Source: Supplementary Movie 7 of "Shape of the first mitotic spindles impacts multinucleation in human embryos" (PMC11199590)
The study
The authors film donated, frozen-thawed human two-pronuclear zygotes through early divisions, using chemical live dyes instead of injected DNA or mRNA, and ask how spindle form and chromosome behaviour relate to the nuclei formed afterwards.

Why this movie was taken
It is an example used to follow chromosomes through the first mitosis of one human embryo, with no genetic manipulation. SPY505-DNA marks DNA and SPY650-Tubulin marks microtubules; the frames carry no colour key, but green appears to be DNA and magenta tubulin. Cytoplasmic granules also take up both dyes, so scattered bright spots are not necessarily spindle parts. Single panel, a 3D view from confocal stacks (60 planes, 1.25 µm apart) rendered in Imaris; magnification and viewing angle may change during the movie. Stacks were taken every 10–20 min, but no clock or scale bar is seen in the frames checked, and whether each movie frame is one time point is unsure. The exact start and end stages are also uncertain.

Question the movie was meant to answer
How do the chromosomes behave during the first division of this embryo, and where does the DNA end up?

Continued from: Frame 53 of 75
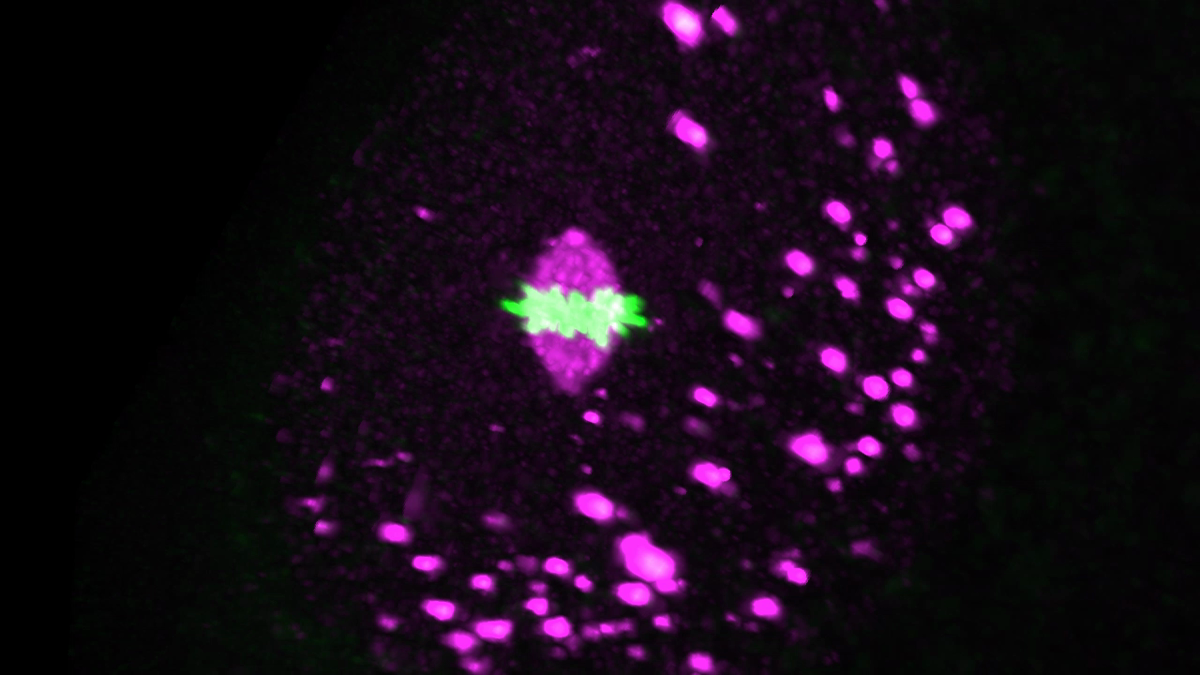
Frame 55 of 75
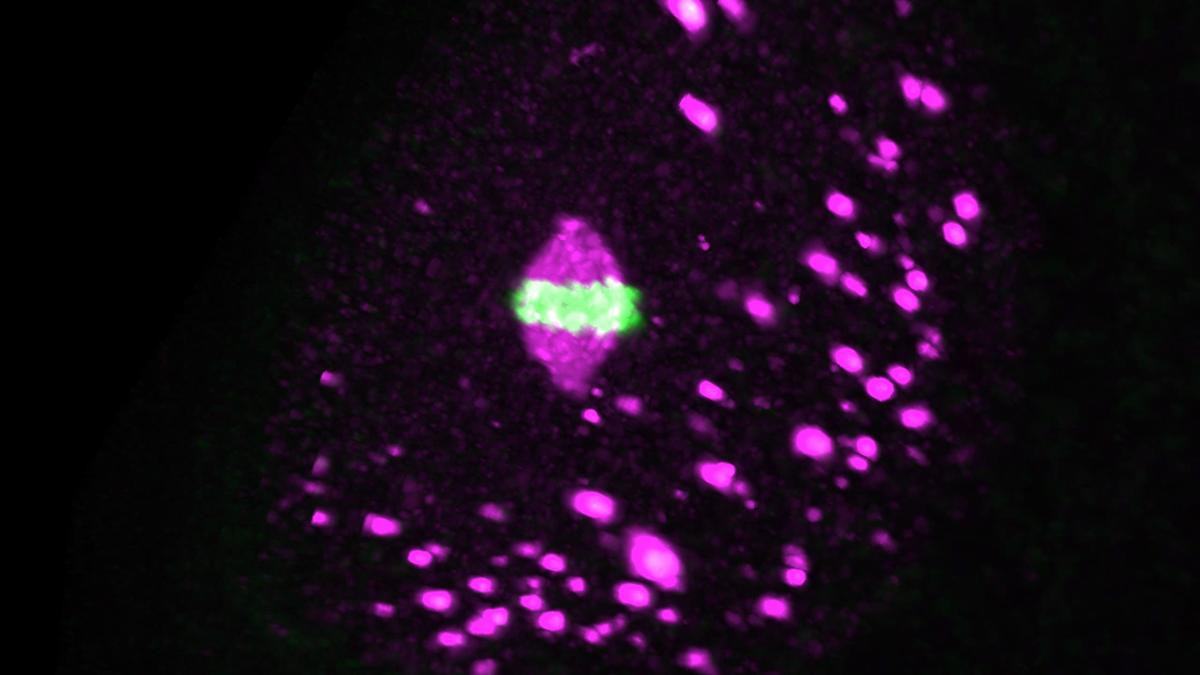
The zygote has tightened its metaphase plate and is probably on the verge of anaphase, but the sisters cannot yet be shown to have parted. In one step, with the granules rearranging as in a new stack, the single ragged band becomes an even, straight-sided one. The splayed rim arms draw in, leaving blunt ends and making the band about an eighth narrower from rim to rim, while its thickness along the spindle is unchanged.

The two pole-facing edges look brighter, but SPY505-DNA is saturated across most of the band; the contrast comes mainly from SPY650-Tubulin, stronger on each face and weaker in the middle. This fits kinetochore fibres ending on paired sisters under tension, or just beginning to part. A tight metaphase plate seen at a slightly different angle could look the same.

The spindle is about 8% longer even after allowing for the enlarging view, which could be the first elongation or a more side-on angle. The bright polar spot is less distinct, weakening its reading as stable focusing. No chromosome is visibly left outside the band.

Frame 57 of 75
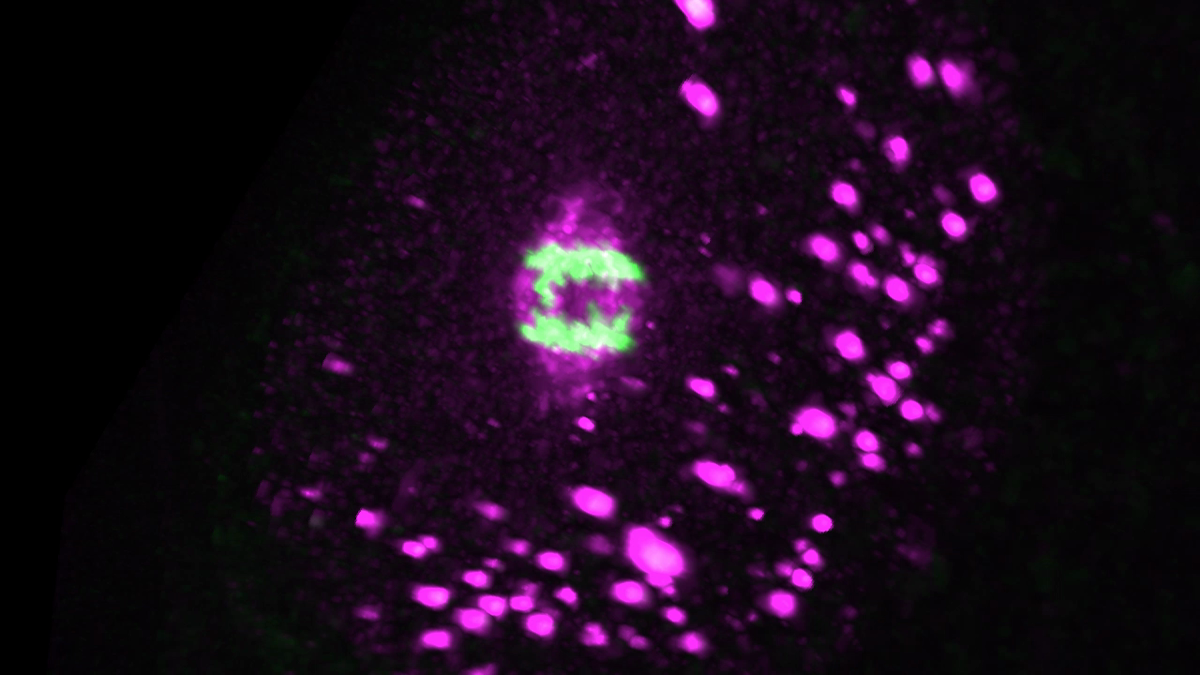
The zygote is now unmistakably in anaphase: its sister chromatids have separated into two roughly parallel SPY505-DNA sets moving toward opposite poles. This happened within one step between stacks, so cohesin cleavage and the first poleward movement were quick relative to the sampling. The open gap is the first clear evidence of separation.

SPY650-Tubulin has faded and become ragged in the half-spindles, and the chromosomes lie closer to the poles. Shortening kinetochore fibres probably did much of this work. Tubulin now also lies between and beside the sets, consistent with midzone microtubules, which could help push them apart.

Separation is not clean everywhere. Chromatin trails from one set along one side and nearly reaches the other, and shorter arms project into the gap elsewhere. These could be long arms catching up, a lagging chromatid or a bridge; whether they clear the midzone will decide. No fully detached chromosome is visible.

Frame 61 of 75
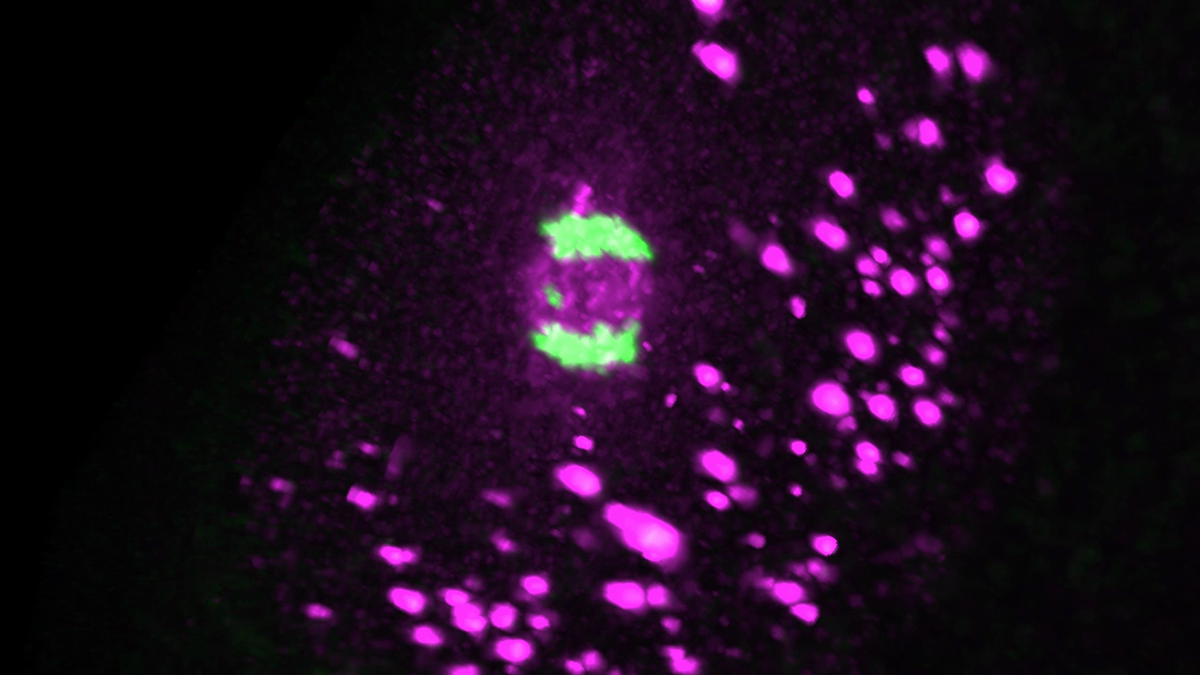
The zygote has moved into late anaphase and left a small piece of chromatin behind in the midzone. In one step, the two SPY505-DNA sets move about half as far apart again and become compact bands. The shorter arms that projected into the gap have been drawn in, so those were simply catching up.

The trailing chromatin did not clear. An isolated SPY505-DNA body now sits roughly midway between the sets, on the same flank, so it is probably a lagging chromatid or chromosome. A kinetochore held by both poles (merotelic attachment) could cause this, but so could an acentric fragment or a bridge whose connecting threads are too thin to see. It lacks the strong tubulin signal of the granules, supporting chromatin.

SPY650-Tubulin has largely left the poles, except for a small tuft at one, and now fills the space between the sets. This fits depolymerised kinetochore fibres and a central spindle, whose sliding microtubules probably help separate the sets. The laggard may still rejoin a set or form a micronucleus.

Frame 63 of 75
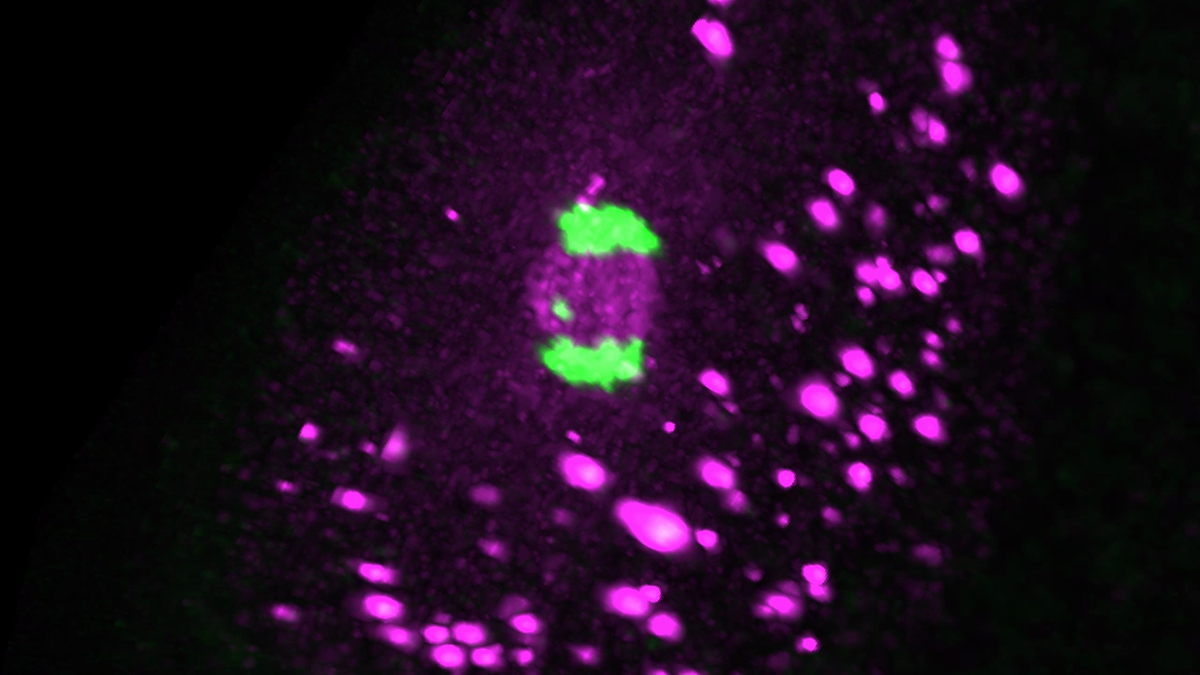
The zygote is in late anaphase, and its central spindle is probably now doing most of the work of separating the chromosomes. In one step between stacks, the two SPY505-DNA sets move roughly a fifth further apart, a smaller gain than in the step before. SPY650-Tubulin fills the wider gap as a more even, slightly bulging barrel. This fits antiparallel midzone microtubules sliding and growing while little spindle remains beyond the sets. The tuft at one pole travels with its set, so it is probably a spindle-pole remnant, though an attached granule is possible.

The lagging chromatin is still isolated, but it is no longer quite midway. Its gap to one set has widened clearly, while its gap to the other is almost unchanged. It is therefore moving with the second set without catching up, perhaps through a stronger attachment to that pole or by being carried with the midzone. It looks brighter, smoother and slightly rounder but not smaller, which could be compaction or viewing angle. No nuclear envelope or cleavage furrow can be identified yet.

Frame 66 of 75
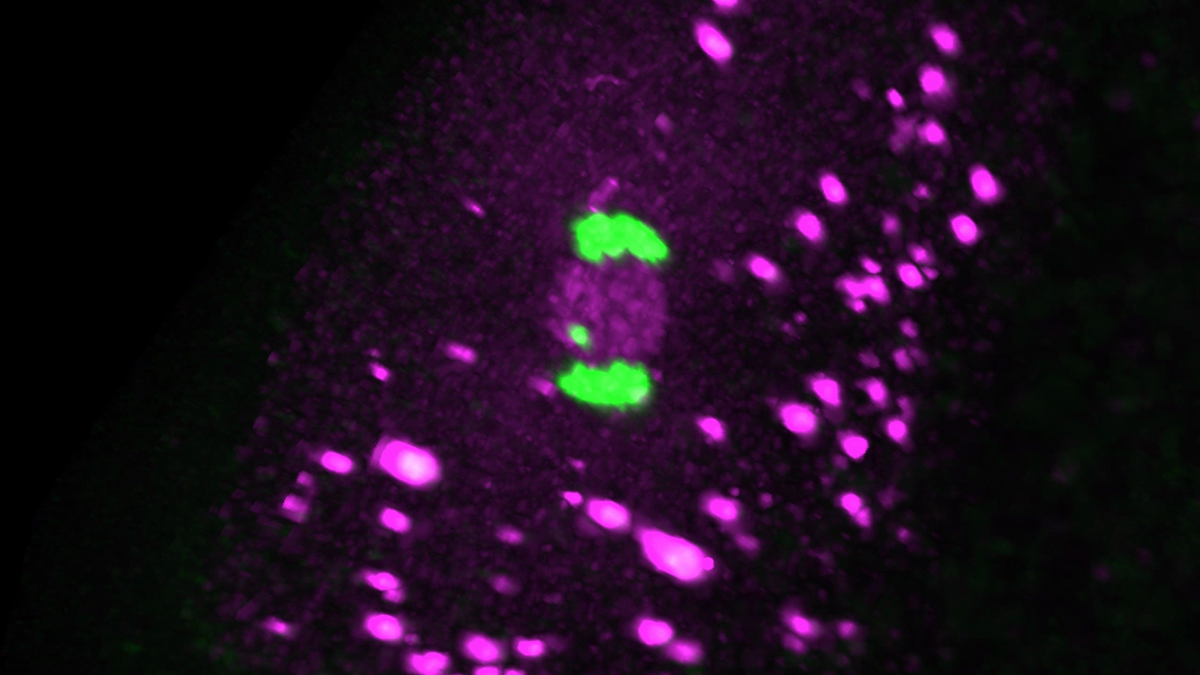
The zygote is finishing anaphase, and its two chromosome sets are probably nearing telophase. In one step between stacks, the sets move apart by only about another tenth, so separation is slowing again. Each SPY505-DNA band becomes slightly narrower, smoother and more uniform, with fewer protruding arms. This fits the chromosome compaction and clustering that precede nuclear envelope reassembly, though no envelope can be seen with these dyes.

SPY650-Tubulin still fills the space between the sets, in a slightly narrower column that bulges less, as expected if midzone microtubules are bundling while they slide and grow. The tuft still caps one set but has dimmed, which favours a dwindling pole remnant over a granule.

The lagging chromatin keeps nearly the same short gap to the nearer set while the farther set recedes. It therefore travels toward that pole without catching up, which strengthens the earlier reading. It will probably end in that daughter cell, either within the main nucleus or as a micronucleus. No cleavage furrow is visible.

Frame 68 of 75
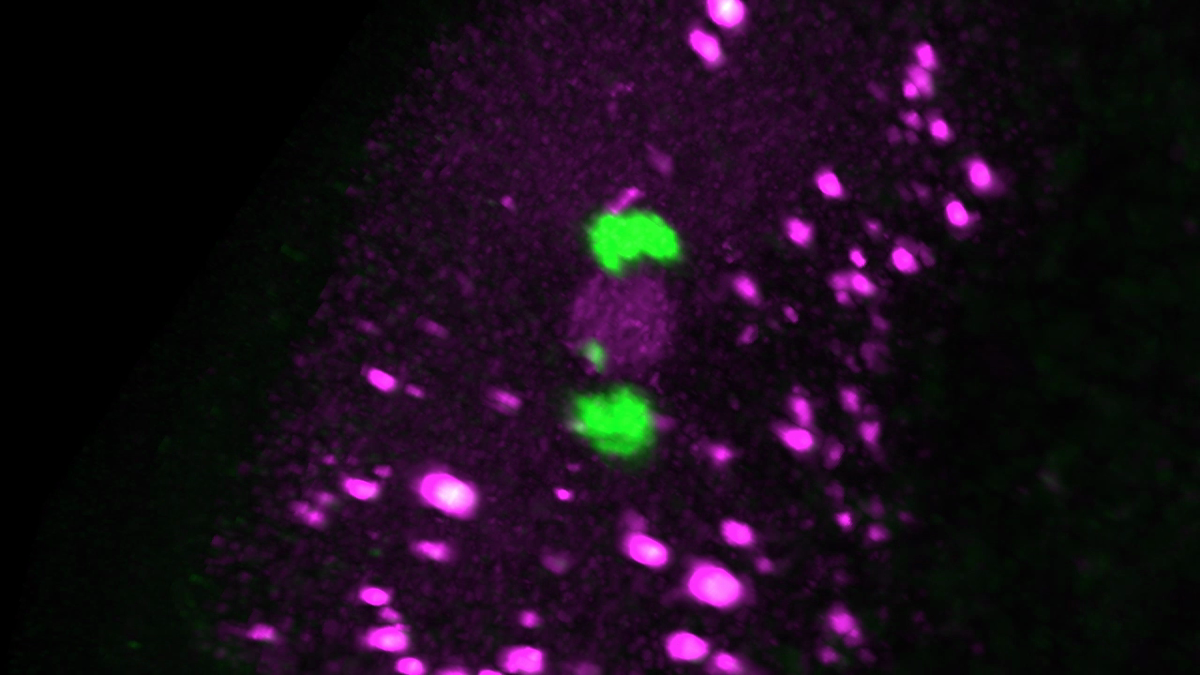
The zygote is moving from anaphase into telophase, and its chromosome sets are probably starting to turn into nuclei. In one step between stacks, the sets end up about a quarter further apart, so separation has picked up again, although the embryo's shifted orientation may add to the gain. The set nearer the laggard changes from a flat band to a rounder, softer-edged SPY505-DNA mass. The other thickens less and keeps a lobe toward the midzone. This fits early decondensation and nuclear assembly, but tilt could also round the nearer set.

SPY650-Tubulin is now a smaller, rounder midzone that barely reaches the nearer set, as expected if central-spindle microtubules are withdrawing from the chromosomes and compacting.

The lagging chromatin, fainter and at the midzone's edge, is still on that set's side but has fallen behind it, their gap about doubling. It is still separate, making a micronucleus more likely. No envelope or furrow can be identified. The polar tuft persists rather than continuing to dim, so an attached granule remains possible.

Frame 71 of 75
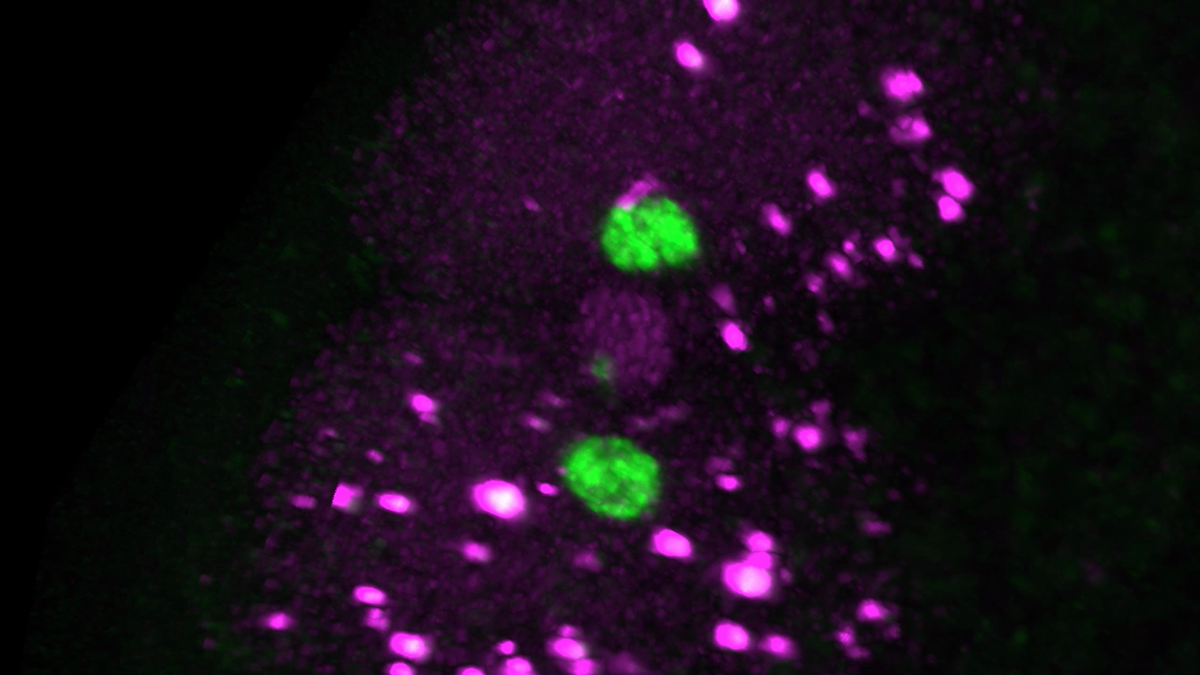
The zygote is now in telophase: each main chromosome set has become a nucleus, and cytokinesis has probably begun. In one step between stacks, both SPY505-DNA masses become rounded, with mottled interiors and smooth, defined edges. This fits decondensing chromatin inside re-forming envelopes, though the envelopes themselves are unlabelled. The nuclei also lie about a third further apart, more than a small turn of the view would readily explain.

SPY650-Tubulin in the midzone has dimmed and separated from both nuclei, as expected when central-spindle microtubules shorten to a bundled remnant. The cytoplasm seems to notch inward on both sides near its level, suggesting an early cleavage furrow. The polar tuft stays against its nucleus, again favouring a pole remnant.

The lagging chromatin is fainter, perhaps from decondensation or depth, and remains at the midzone's edge. It no longer follows the nearer set, whose nucleus has left it well behind. It lies slightly on that nucleus's side of the apparent furrow, so a micronucleus in that daughter is likely, but not yet shown.

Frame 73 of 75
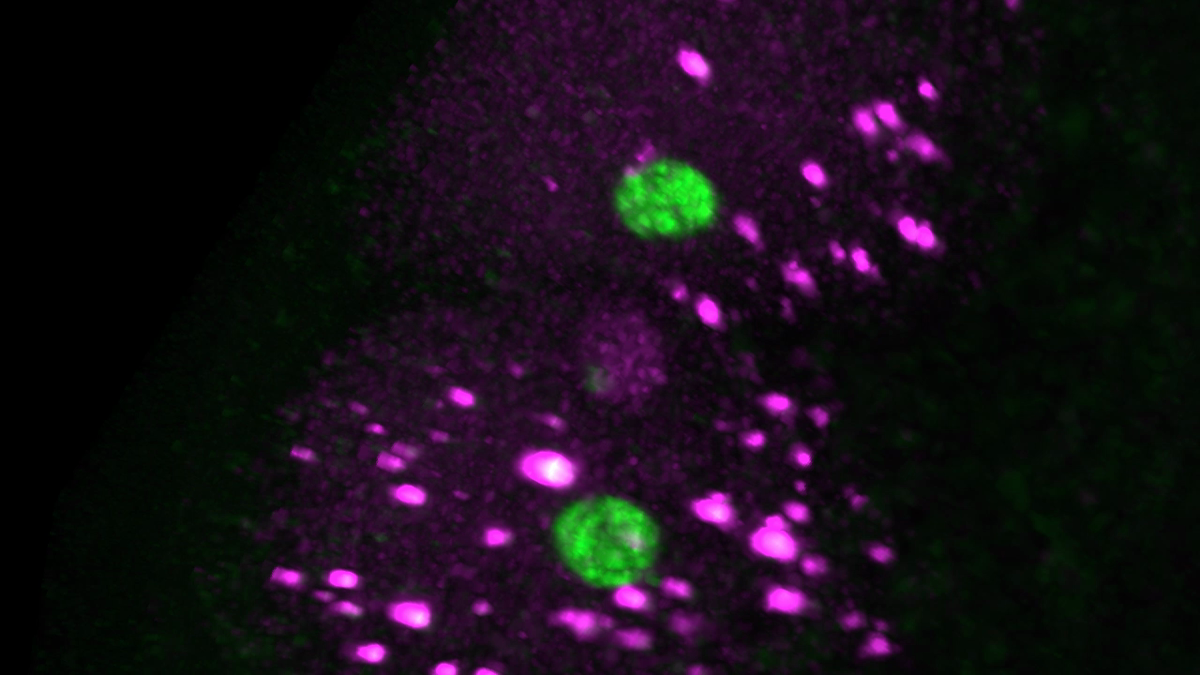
The zygote is progressing through telophase, with its two nuclei maturing and moving deeper into the prospective daughters. In one step between stacks, they end up about 40% further apart. The nucleus nearer the laggard passes nearby granules that shift the opposite way, so it is travelling through the cytoplasm and not merely tilting with the view. Microtubules of the poles probably pull or push it there, but none are resolved. Both nuclei are slightly larger, with smoother outlines and finer SPY505-DNA texture, consistent with decondensation and nuclear import.

SPY650-Tubulin in the midzone occupies a smaller area, and the polar tuft is smaller, as expected during spindle disassembly. The cytoplasmic notch is clearer and reaches inward toward the midzone, supporting cytokinesis, though completed separation is not shown.

The lagging chromatin is fainter and more diffuse, still at the midzone's edge and stranded from both nuclei. It remains slightly nearer the same nucleus, on that side of the apparent furrow. Decondensation could explain the fading, as in a forming micronucleus, but so could depth or dye loss.

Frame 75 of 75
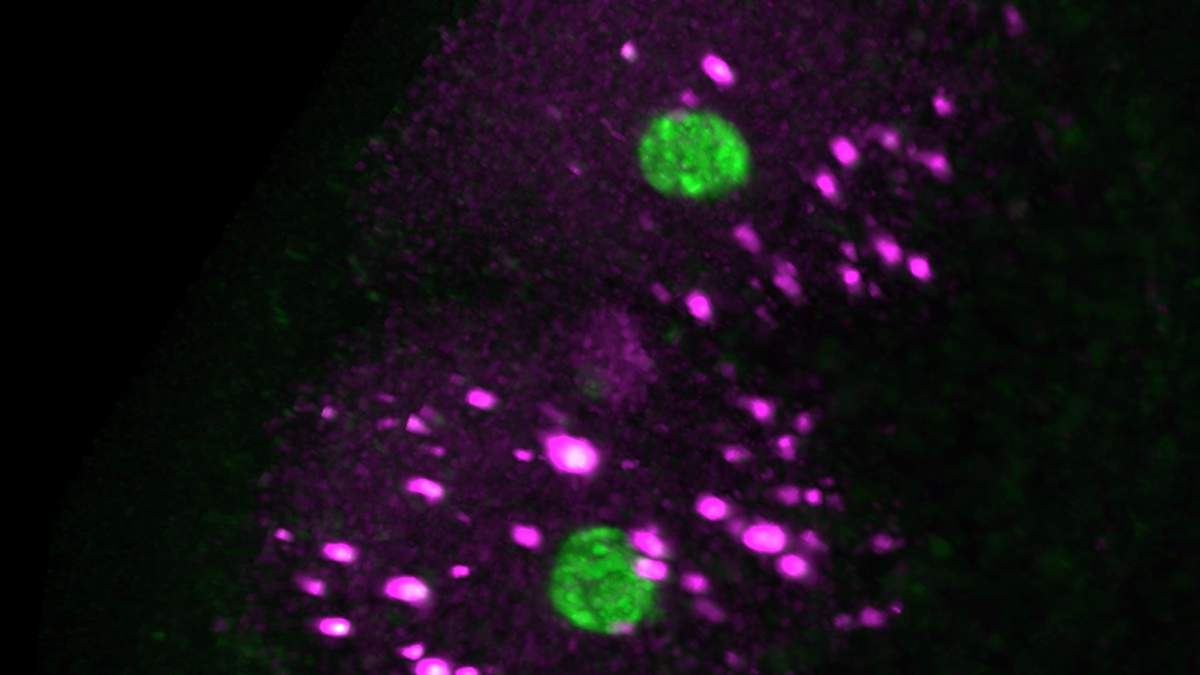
The embryo is in late telophase, with nearly all its chromosomes packaged into two nuclei that continue to separate and grow. In one step between stacks, the nuclei end up about a quarter further apart, a smaller gain than before. Granules near the midzone barely move or shift the other way, so the nuclei are migrating, not just magnified. Their larger outlines and finer SPY505-DNA texture fit continuing decondensation and import.

SPY650-Tubulin stands out less in a shrinking midzone remnant, and the polar tuft is reduced to a small spot, as spindle disassembly predicts. The cytoplasmic notch persists, but completed cytokinesis is not shown.

The lagging chromatin, now a faint, rounded body, stays beside the midzone and joins neither nucleus. A micronucleus is its likely fate, probably in the daughter whose side it lies on, but neither an envelope nor that inheritance is demonstrated. Whether it came from the early side cluster is unknown, because individual chromosomes could not be followed through the plate.

